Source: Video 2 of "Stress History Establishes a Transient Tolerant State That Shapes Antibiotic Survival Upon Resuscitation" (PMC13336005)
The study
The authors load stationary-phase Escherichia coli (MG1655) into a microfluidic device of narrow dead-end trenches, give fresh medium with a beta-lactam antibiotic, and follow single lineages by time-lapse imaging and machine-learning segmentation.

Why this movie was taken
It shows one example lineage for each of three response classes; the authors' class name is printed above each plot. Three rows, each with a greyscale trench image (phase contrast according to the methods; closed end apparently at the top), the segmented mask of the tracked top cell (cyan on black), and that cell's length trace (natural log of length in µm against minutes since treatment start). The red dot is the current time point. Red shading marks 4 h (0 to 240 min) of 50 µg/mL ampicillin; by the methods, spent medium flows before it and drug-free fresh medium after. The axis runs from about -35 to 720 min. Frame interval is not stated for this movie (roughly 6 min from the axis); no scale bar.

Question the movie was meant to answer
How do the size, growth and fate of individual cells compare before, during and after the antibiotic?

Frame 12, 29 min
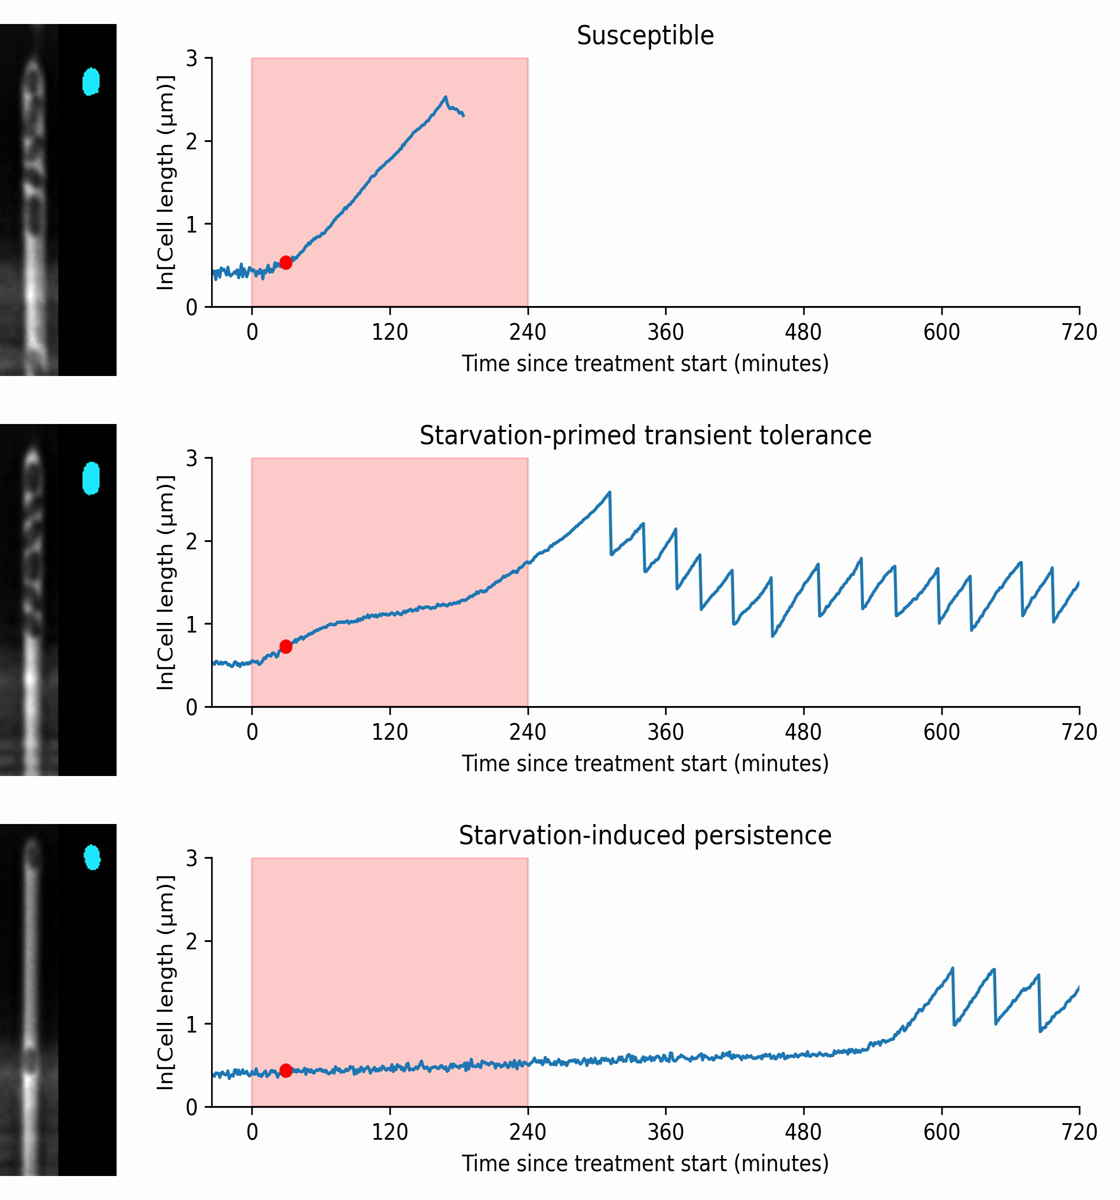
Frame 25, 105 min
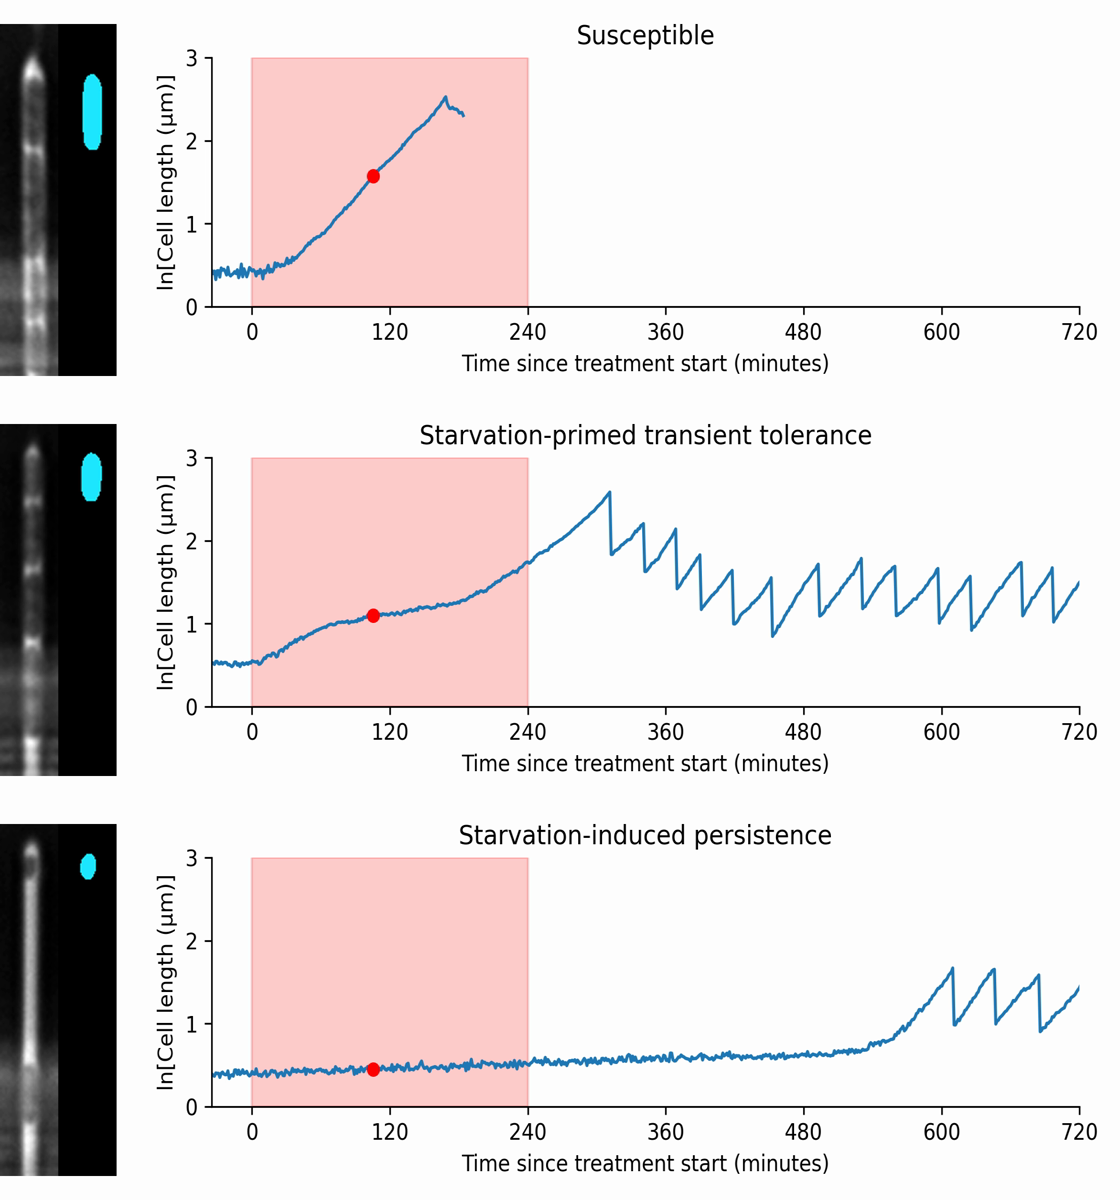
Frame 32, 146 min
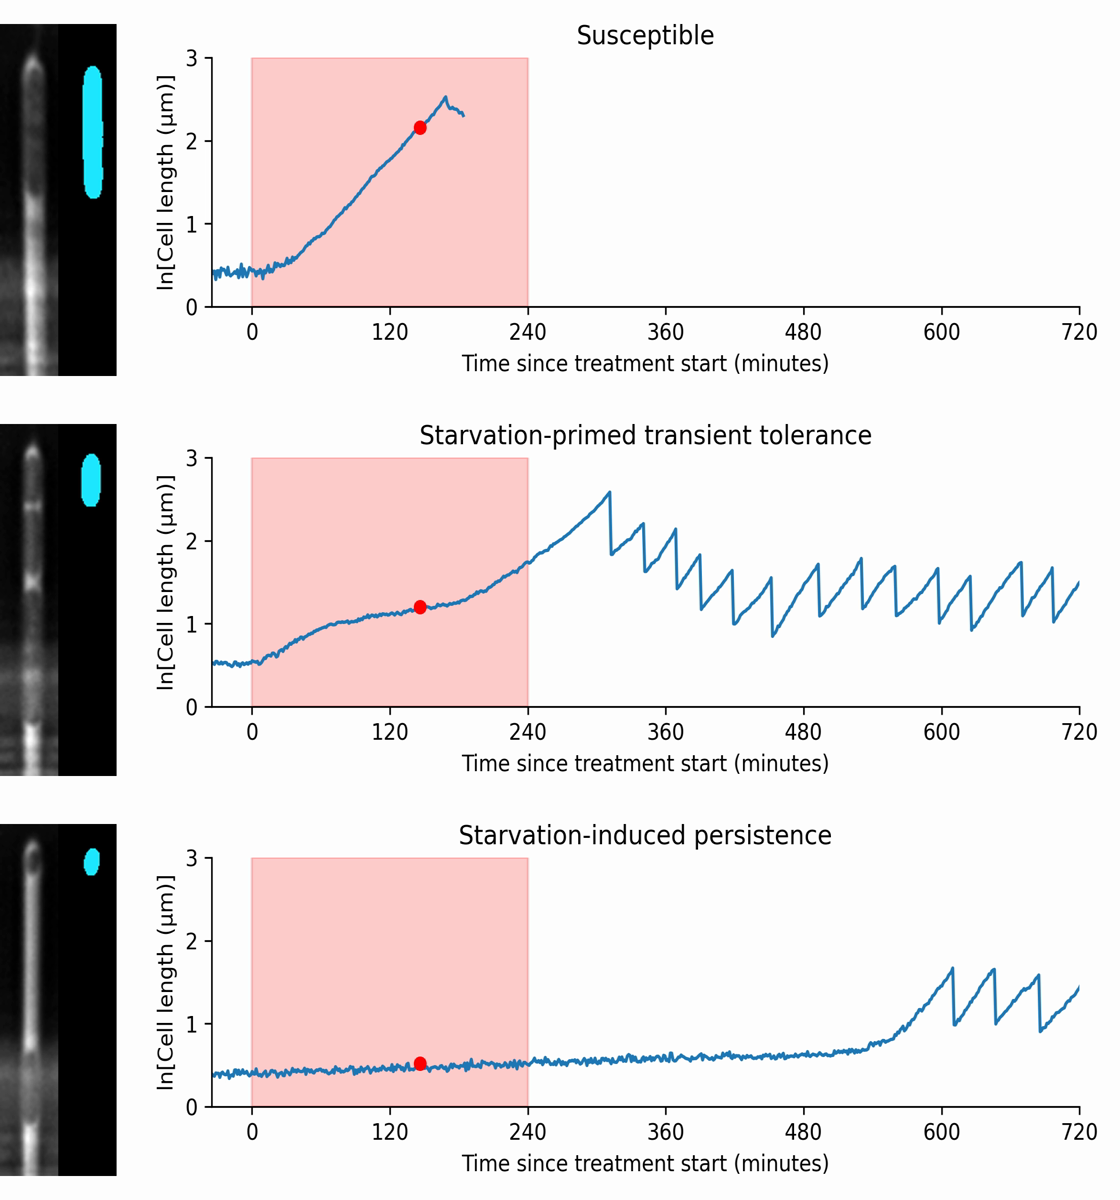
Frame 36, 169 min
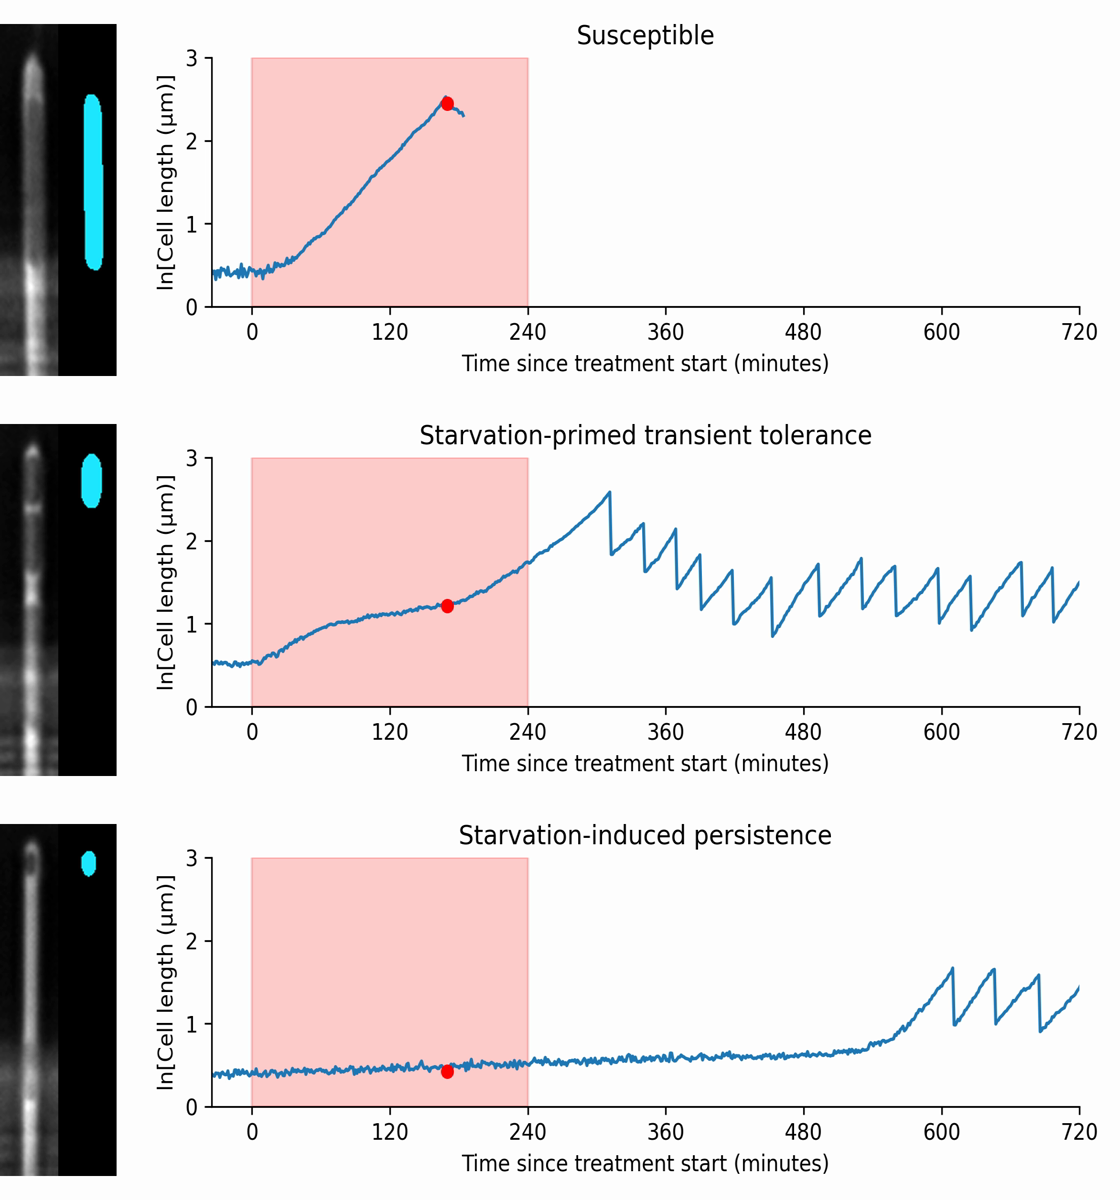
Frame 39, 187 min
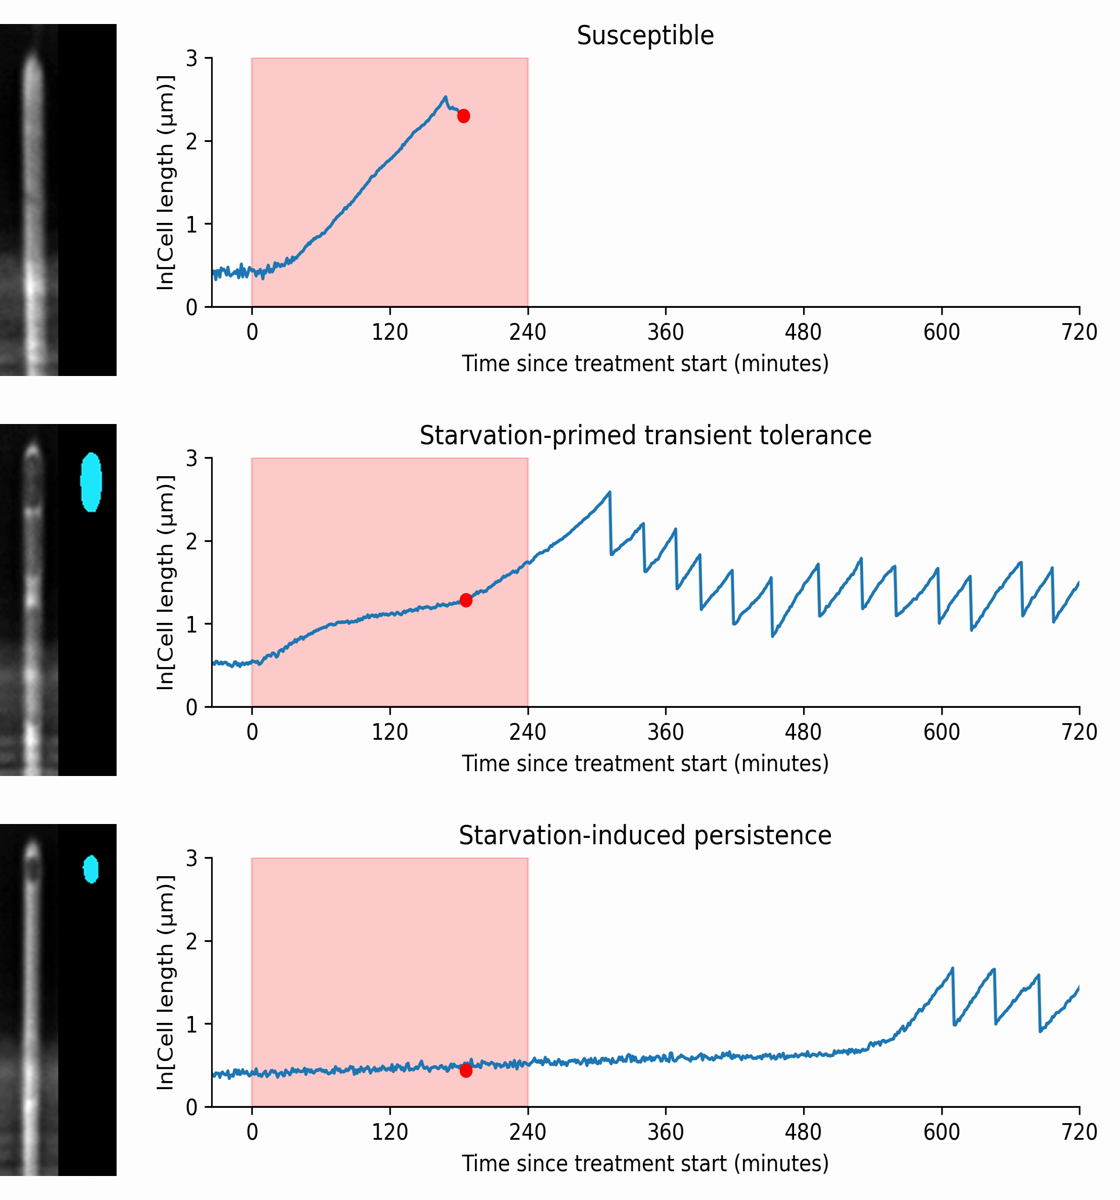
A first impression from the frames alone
The first cell to wake brakes after less than one length doubling, then speeds up again with ampicillin still flowing. Frames: the tolerant cell starts elongating about 6 to 12 min after the switch, before the susceptible cell. From about 70 min it slows sharply, at ln length near 1.0 (about 1.8 times its starting length). It speeds up again from about 180 to 190 min, an hour before drug removal. Its immediate neighbour does not brake early, so the brake is specific to this cell. The class name (starvation-primed transient tolerance) suggests the authors know the overall pattern, but the early waking, the brake point and the release under drug are not explained by the background. Inference: the brake comes roughly where a first division would fall due, so a blocked septation attempt, an induced envelope or stringent response, or an exhausted starvation reserve are all candidates.

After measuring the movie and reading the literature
Surviving cell slows, then regrows under ampicillin
One starved bacterium that survives ampicillin starts growing, slows to about a third of its rate after an hour, and speeds up again while the drug still flows; the paper already reports, plots and names this, and sees it without drug too.

What could not be tested comes first: one tolerant lineage is shown, the other movie shows loading only, and no reporters or untreated images are available, so the cause of the brake is untested here.

The behaviour itself is real in 1 of 1 tolerant cell. Printed trace, mask and a kymograph from the images agree. The cell starts within about 10 min, brakes at 63 min (56 to 68) at 1.57 times its starting length, and creeps at 0.15/h against 0.46/h before. Slopes rise from about 180 min and the fitted release is 195 min (191 to 198), with drug on until 240. Two corrections: the brake begins nearer 1.6x than 1.8x, and earlier waking is only weakly supported, since slopes at 20 min equal those of the susceptible cell.

The same slope test finds no comparable brake in the susceptible cell, the persister, or 3 of 3 trench neighbours. Cell 3 slows mildly, from 0.83 to 0.60/h. Neighbours grow at 0.73 to 0.82/h through the onset of the brake, which argues against poor medium or crowding; they are useful only to about 128 min, before cell 2 stops and fades. Core brightness rises across the trench at 64 to 87 min, most in the braking cell, so I leave it unread. Cell 2's fading near 180-186 min is close to the release, one coincidence I cannot exclude.

A blocked first division is not supported: no constriction appears, and the four other growing cells measured pass a doubling without a brake. One cell cannot rule it out.

The source paper makes this its central result. Tolerant cells start normally, slow within 30 to 120 min, keep a low rate, then accelerate, independent of drug removal. Figure 4a apparently plots this lineage: 13 measured divisions match its drops by eye. Figure 4c shows the tolerant cluster among 382 survivors, Figure S4 the class mean and Figure S5 slowdowns in untreated cells. Ampicillin is therefore not required, though it may shift timing. Figure 5b ties frequency to culture age. Against a simple reading, the class-mean length rises without a sharp plateau (Figure S7a), and exponential-phase survivors also slow (Figure S3).

Nearest opened work outside the source is PMC12074638. What is left as new is the neighbour comparison and the relative length of one brake. A size-triggered brake gets 4%. Low interest: real, but already reported.

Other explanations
1. Blocked first septation near one doubling: about 5%. For: one cell braked at 1.57x and did not divide. Against: no constriction seen; cells 2, 3 and 4 and the susceptible cell pass 2x without a brake; the class-mean rate falls from about 45 min at roughly 1.2x by eye (Figs S4, S7a). Not excluded, as means blur single cells and weak resolution hides early septa.
2. Drug-induced envelope or stringent response as sole cause: about 10%. For: treated slowdown looks earlier than untreated. Against: slowdown occurs without drug (Fig. S5). A contribution remains open.
3. Exhausted reserve or starvation damage needing repair: a possible mechanism beneath the best explanation, untested.
4. Local nutrient or drug shortage, or crowding: under 5%. Against: adjacent cells grow, and the susceptible closed-end cell in a crowded trench does not brake.
5. Neighbour lysis releasing the brake: about 5%. For: cell 2 loses contrast at 180-186 min, close to release; one event, so not excluded. Against: outer cells lost at about 134 to 163 min without release; the paper's release times vary widely.
6. Tracking, focus or segmentation artefact: under 2%. Trace, mask and kymograph agree.

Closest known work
Nearest: PMC13336005 (opened, the source): same phenomenon, apparently the same lineage. Left as new: only the trench-neighbour comparison (3 of 3 not braking) and the brake stated as 1.57x starting length, both n = 1 braking cell.
PMC12074638 (opened, passages): over a million E. coli cells; ampicillin survivors that were growing before exposure, including responsive growth arrest. Same: growing cells can survive. Differs: growth scored before drug; post-stationary ampicillin conditions raise non-growing survivors.
PMC8858994 (opened, passages): regrowth after starvation is immediate, late or absent, tied to damage. Same history; differs in being a lag, no start-brake-restart and no antibiotic in the passages read.
PMC6217170 (opened, passages): FtsZ limits first division after starvation; bears on the septation rival, no elongation brake in the passages read.
Not opened, search abstracts only: PMC10333910, PMC4822139, PMC4770409.

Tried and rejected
1. Width replacing length growth: width rises alike in the susceptible cell; rejected.
2. Core brightening as a sign of damage: shared across the trench, though larger in the braking cell; not used.
3. Neighbour lysis as release trigger: one coincidence; not supported, not excluded.
4. Constriction at the brake: none seen.
5. Brake in other lineages by the same slope test: none comparable; cell 3 has a milder fall, 0.83 to 0.60/h.
6. Replication in Video 1: loading only.
7. A keyword search of the paper returned 'no match' even for words it contains; not used as evidence.

